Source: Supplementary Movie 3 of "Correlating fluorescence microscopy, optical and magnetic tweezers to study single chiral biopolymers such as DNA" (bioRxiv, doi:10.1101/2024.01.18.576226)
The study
The authors build an instrument combining optical tweezers (a near-infrared laser holding a bead), magnetic tweezers (coils whose rotating field turns that bead) and fluorescence microscopy. They use it to stretch and twist single DNA molecules in vitro. No cells are involved.

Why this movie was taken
It belongs to the brightfield tests of twisting torsionally constrained DNA. A roughly 15 kbp construct made from lambda phage DNA links two beads. In the labelled opening frame, the upper bead is the anchor bead (nominally 5 µm, fixed to the glass) and the lower is the optically trapped magnetic bead (nominally 3 µm). An arrow marks the tether position; brightfield has no DNA marker. The trap is kept stationary, without force clamping, while the magnetic bead is continuously rotated (1 Hz in the text) to overtwist the DNA. Single panel, greyscale; printed clock 0 to 5.00 s, scale bar 2 µm. How much rotation preceded the clip is not stated.

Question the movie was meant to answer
How do the tethered bead and its distance from the anchor bead behave as the DNA is continuously overtwisted with a fixed trap?

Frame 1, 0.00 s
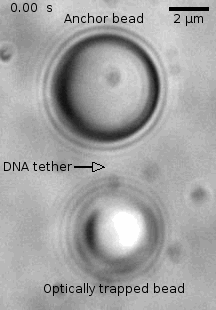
A single DNA molecule of about 15 kbp, roughly 5 µm long if fully straightened, links a glass-fixed anchor bead to a magnetic bead. The optical trap acts as a soft spring that holds the magnetic bead's position, while the rotating magnetic field turns it. Because the DNA is torsionally constrained at both ends, added turns cannot escape by swivelling and must be stored in the molecule. In other single-molecule work, overtwisted DNA first takes up turns as twist. At low tension it then buckles into plectonemes, supercoiled loops that consume length. With a stationary trap and no force clamp, such shortening should pull the bead toward the anchor until the trap's restoring force balances the rising tension. At 1 Hz, this clip would add only about five turns to a helix of roughly 1,400.

For now, the two beads stand apart, with about 3 µm between their surfaces judging from their centres and nominal sizes. That is well below the contour length, so the DNA is probably not fully stretched: it may be slack and coiled by thermal motion, or already shortened by earlier turns. Unknown attachment points and bead heights make this uncertain, and the DNA itself is invisible in brightfield. One frame cannot show rotation, so this separation is the baseline.

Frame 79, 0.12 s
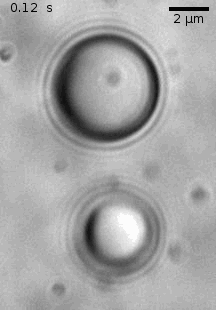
The DNA has not measurably shortened over this 0.12 s. The magnetic bead stays about as far from the anchor, which is also still, with any sideways shift only about 0.1 to 0.2 µm. That fits the dose: at 1 Hz the DNA gains only about an eighth of a turn, too little to expect a visible change in length whether it is storing twist or already buckled.

What changes is the magnetic bead's image: its bright centre dims and its surrounding rings draw in, step by step, while the anchor's image holds steady. The bead has therefore probably moved along the optical axis, where a trap holds most weakly. Rotation could cause this if the DNA is attached off the rotation axis or the bead's magnetic material is uneven; thermal motion is another possibility. Turning itself is not directly visible, since the specks near the bead's edge stay put and are probably not on it. A repeat every second would favour rotation.

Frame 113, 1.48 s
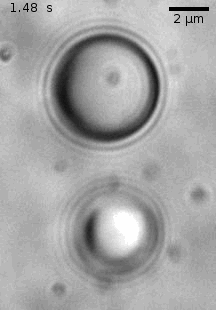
The magnetic bead is being driven rhythmically while the DNA's length shows no measurable change. The bead's image passes from bright-centred with broad rings to dimmer and sharper-edged and back every 0.48 s, while the anchor bead's image holds steady. The regular repeat argues against thermal motion and points to forced movement, mainly along the optical axis.

This is about two cycles per nominal 1 Hz turn. Either the bead is disturbed twice per turn, or it turns about twice as fast as stated. Successive cycles look alike, with no alternation between half-turns, so faster rotation is a serious possibility. A force on the bead's induced magnetism would peak twice per field turn, but it needs a field gradient. The authors describe a nearly uniform field, which should turn the bead and pull it only weakly.

Across these cycles the bead's centre swings only about 0.1 µm sideways and its gap from the anchor shows no steady decrease. About 1.5 turns at 1 Hz, or three if each cycle is a turn, could be stored as twist. Even in buckled DNA, they would typically consume only tens of nanometres each, easily hidden here.

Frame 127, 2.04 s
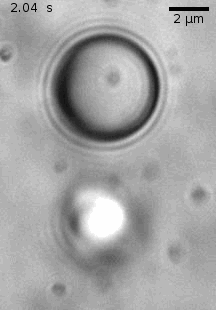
The magnetic bead has broken out of its rhythm and is probably slipping partly or wholly out of the optical trap, while DNA tension may help draw it toward the anchor. It completes one more familiar excursion, sharpest near 1.66 s and bright-centred again by 1.84 s. Around 1.9 s, when it would normally be at its most defocused, it defocuses further than before instead of returning. By 2.04 s it has shifted roughly 1 µm sideways and 0.5 µm toward the fixed anchor, whose image is unchanged. Leaving at this point of the cycle suggests that the bead first lost its hold along the optical axis.

At 1 Hz this 0.2 s adds only about a fifth of a turn, so newly added turns are too few to explain the move. More likely, tension already stored in the DNA, or a magnetic pull, carried the bead to where the trap holds weakly. Overtwisted DNA near its buckling point can also convert stored twist abruptly into a plectoneme, and the authors attribute the escape to such buckling; the DNA is not visible here to confirm it. The sideways path is weak evidence against tether tension, because defocus itself displaces this bead's bright centre and the attachment points are unknown. Whether the bead is lost or will be recaptured is still open.

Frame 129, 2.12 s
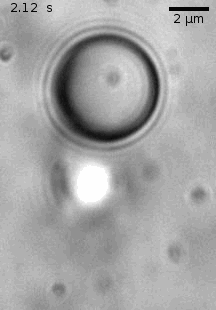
The magnetic bead has now very probably escaped the trap and is being pulled rapidly toward the anchor. Its bright centre moves about 1.7 µm anchorward and 0.6 µm sideways in 0.08 s, and most of the approach falls in the second half. Its rings also fade, so it is probably moving farther out of focus, which makes these distances approximate. The anchor stays still.

Thermal motion would typically carry such a bead only 0.1 to 0.2 µm in this time, and added twist is under a tenth of a turn. At roughly 20 to 25 µm/s, water drag implies a net pull of about half a piconewton or more. That suits an intact DNA tether recoiling as the trap lets go, and the anchorward path strengthens tension as a cause over the earlier sideways shift. Relaxed DNA this far below full length would pull more weakly, so plectonemes from earlier turns probably keep it taut. A magnetic-field gradient could also contribute.

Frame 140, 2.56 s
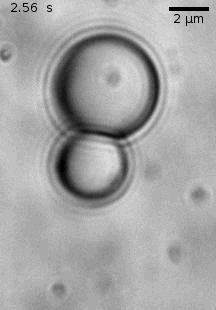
The magnetic bead has reached the anchor and stays there, so escape from the trap's hold has ended in apparent bead-to-bead contact. By 2.20 s it has closed the last 0.9 µm or so and come back near focus. The centres are then about 4 µm apart, close to the sum of the nominal radii, and the bead stays against the anchor through 2.56 s.

An intact, strongly supercoiled tether reeling the bead in is the likeliest cause. Contact hides the DNA's true length, because the attachment points are unknown. Surface sticking or a magnetic pull could also hold the bead, so staying put does not prove that the tether survives.

The bead is not rigidly stuck at first: it shifts about 0.3 µm sideways along the anchor between 2.28 and 2.36 s, probably rolling or sliding. Its rim sharpens again by 2.56 s, so it still moves or tilts slightly along the optical axis. That could be the field's rhythm resuming, but one change cannot show it.

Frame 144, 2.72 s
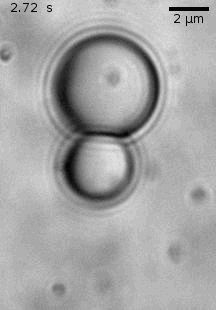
The magnetic bead is moving back around the anchor bead while apparently staying in contact with it, so neither sticking nor the tether has locked it in place. It barely moves until about 2.60 s, then shifts about 0.3 µm sideways by 2.72 s. The direction is opposite to its shift at 2.28 to 2.36 s, and it returns almost to where it was before that shift. Its centre-to-centre distance stays near 4 µm, and the fixed anchor does not move.

Such a to-and-fro arc is what an intact, strongly shortened DNA tether could allow: tension presses the bead inward but leaves it free to slide or roll. Weak surface adhesion or magnetic attraction could do the same, so tether survival remains unproven. The reversal argues against a steady pull or one-way rolling and hints that the rotating field is rocking the bead again. Thermal motion alone could carry a free bead of this size roughly 0.2 µm in this time, so it may contribute. Only a fraction of a turn is added, too little for new supercoiling to explain the shift. Focus changes are slight, so a return of the half-second rhythm is not yet clear.

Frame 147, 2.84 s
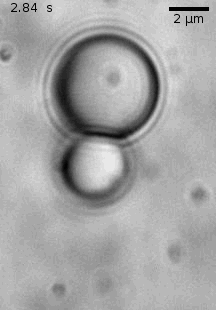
The magnetic bead is still held against the anchor, but it now springs back sideways as it moves out of focus along the optical axis. It reaches the end of its slow return near 2.76 s, hardly moves until 2.80 s, then goes back about 0.2 µm by 2.84 s. Over the same frames its bright centre intensifies and its dark rim softens, most strongly by 2.84 s, while the fixed anchor's image hardly changes away from the contact. The projected centre distance stays near 4 µm. That does not rule out axial travel, because rolling half a micrometre over or under the anchor would shorten it by only about 0.03 µm.

This quick stroke comes 0.48 s after the similar one at 2.28 to 2.36 s and runs in the same direction. The interval matches the bead's cycle in the trap, so the rotating field is probably rocking it again. Thermal jitter is a weaker explanation for a stroke that repeats on time, though two repeats are few and uneven defocus makes its size uncertain.

Mobility at contact argues against rigid sticking, without proving that the DNA survives.

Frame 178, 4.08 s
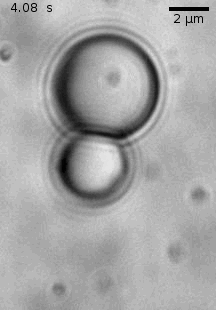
The magnetic bead is still held against the anchor and has not been pulled back out by the trap, but the field is visibly driving it again. Between 2.84 and 4.08 s it rocks through about two and a half cycles of 0.48 s, with bright-centred, blurred moments near 2.84, 3.32 and 3.80 s and sharper edges near 3.20 and 3.68 s. The cycle has the same length as before escape and nearly keeps its timing, which points to the external field as the clock. As in the trap, this is twice the nominal 1 Hz, and whether the bead makes one or half a turn per cycle is not visible.

The bead also rocks about 0.4 to 0.5 µm sideways. It crosses one way within about 0.1 s near 3.32 and again near 3.80 s, rests for about 0.2 s, and returns in 0.16 to 0.2 s. That unevenness suggests lag and release, perhaps from contact friction or a magnetic torque that builds before slipping.

With almost no net displacement, nothing suggests sustained rolling or DNA re-extension. A shortened tether or weak adhesion could allow this motion. Whether the bead still twists the DNA cannot be seen.

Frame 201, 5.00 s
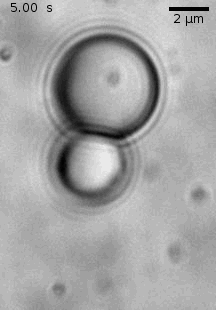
The magnetic bead remains trapped against the anchor, rocked by the field, and the DNA shows no sign of re-extending before the clip ends. The bead swings about 0.45 µm sideways, crosses back quickly between 4.72 and 4.84 s, then nearly stalls. It is most defocused near 4.76 s, 0.96 s after its match at 3.80 s, or two cycles of about 0.48 s. The quick crossing recurs at the same phase, supporting forced lag and release over chance slipping.

The centres stay about 4 µm apart, so the contact has lasted roughly 2.8 s. Rocking without net travel fits a bead pinned by a short, supercoiled tether or by weak adhesion; it does not prove full turns or an intact DNA.

Overall, the separation did not shrink gradually but collapsed in about 0.2 to 0.3 s. That suggests DNA tension, probably built by earlier turns, overcame a trap weakened by the bead's magnetic wobble.

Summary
A DNA molecule fixed against swivelling links a glass-fixed anchor to a magnetic bead held by a springlike optical trap. Turns imposed by the rotating field must be stored as twist or, in other work, as length-consuming plectonemes. Until about 1.88 s the bead was driven along the optical axis every 0.48 s, while its surface stayed about 3 µm from the anchor's. At the defocused end of a cycle it failed to return, moved sideways and anchorward by 2.04 s, and reached the anchor by about 2.20 s. DNA tension, probably from supercoiling built before the clip, likely pulled it out while its driven wobble weakened the trap's hold; the authors attribute the escape to supercoiling force and DNA buckling. Contact left it more than 3 µm from its trapped position, probably beyond the trap's capture range, which would explain why it never returned. Through 5.00 s it rocked at contact with the same 0.48 s cycle.

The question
Partly answered. With a fixed trap, the bead's distance from the anchor did not shrink measurably or gradually. It held at roughly 3 µm between surfaces (0.00 to 1.84 s), then collapsed to contact within about 0.3 s (1.92 to 2.20 s), and stayed there. The same study's force-clamped movie contrasts: with the stage moving to hold force, the centres of a twisted pair come nearly 3 µm closer over two minutes. The outcome is clear, but the cause is inferred. Only about two turns at 1 Hz, or four if each cycle is a turn, preceded the collapse, so most of the twist would have to predate the clip. DNA, force and actual bead rotation are invisible. The study's movie of an untwisted tether shows the trapped bead pulled about 0.9 µm by stretching and returning to the trap, but there is no matched nicked-tether control. Tether survival after contact is also unproven.

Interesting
First, the bead's cycle lasts 0.48 s both in the trap and at contact, about twice per nominal turn. The study's force-clamped twisting movie shows the same period in its first two time windows and its untwisted stretch does not, so the rhythm probably comes from the field. Cycles do not alternate, which suits rotation near 2 Hz or a bead disturbed identically each half-turn. A pull on induced magnetism is less certain because the field is described as uniform. Confidence is moderate that the field sets the rhythm and low on the mechanism. Vary the field frequency and track a fluorescent mark on the bead, which would also show whether it makes full turns.

Second, the separation fails abruptly at the defocused end of a cycle. The tether and trap may cross a mechanical threshold where stored supercoiling tension exceeds a hold weakened by axial excursions. In the study's fluorescent twisting movie, the escaping bead likewise blurs strongly as it leaves the trap. Confidence is moderate. Count turns from a relaxed start, calibrate trap force, and compare opposite rotation, nicked DNA and a stiffer trap.

Third, the bead rocks 0.4 to 0.5 µm at contact, quickly one way, then resting before a slower return, without net travel. A short supercoiled tether could act as a flexible leash, but weak adhesion would look similar. Confidence is low. Unwind the DNA, or cut it with a restriction enzyme, and see whether the bead frees itself; stain the DNA to check its survival.

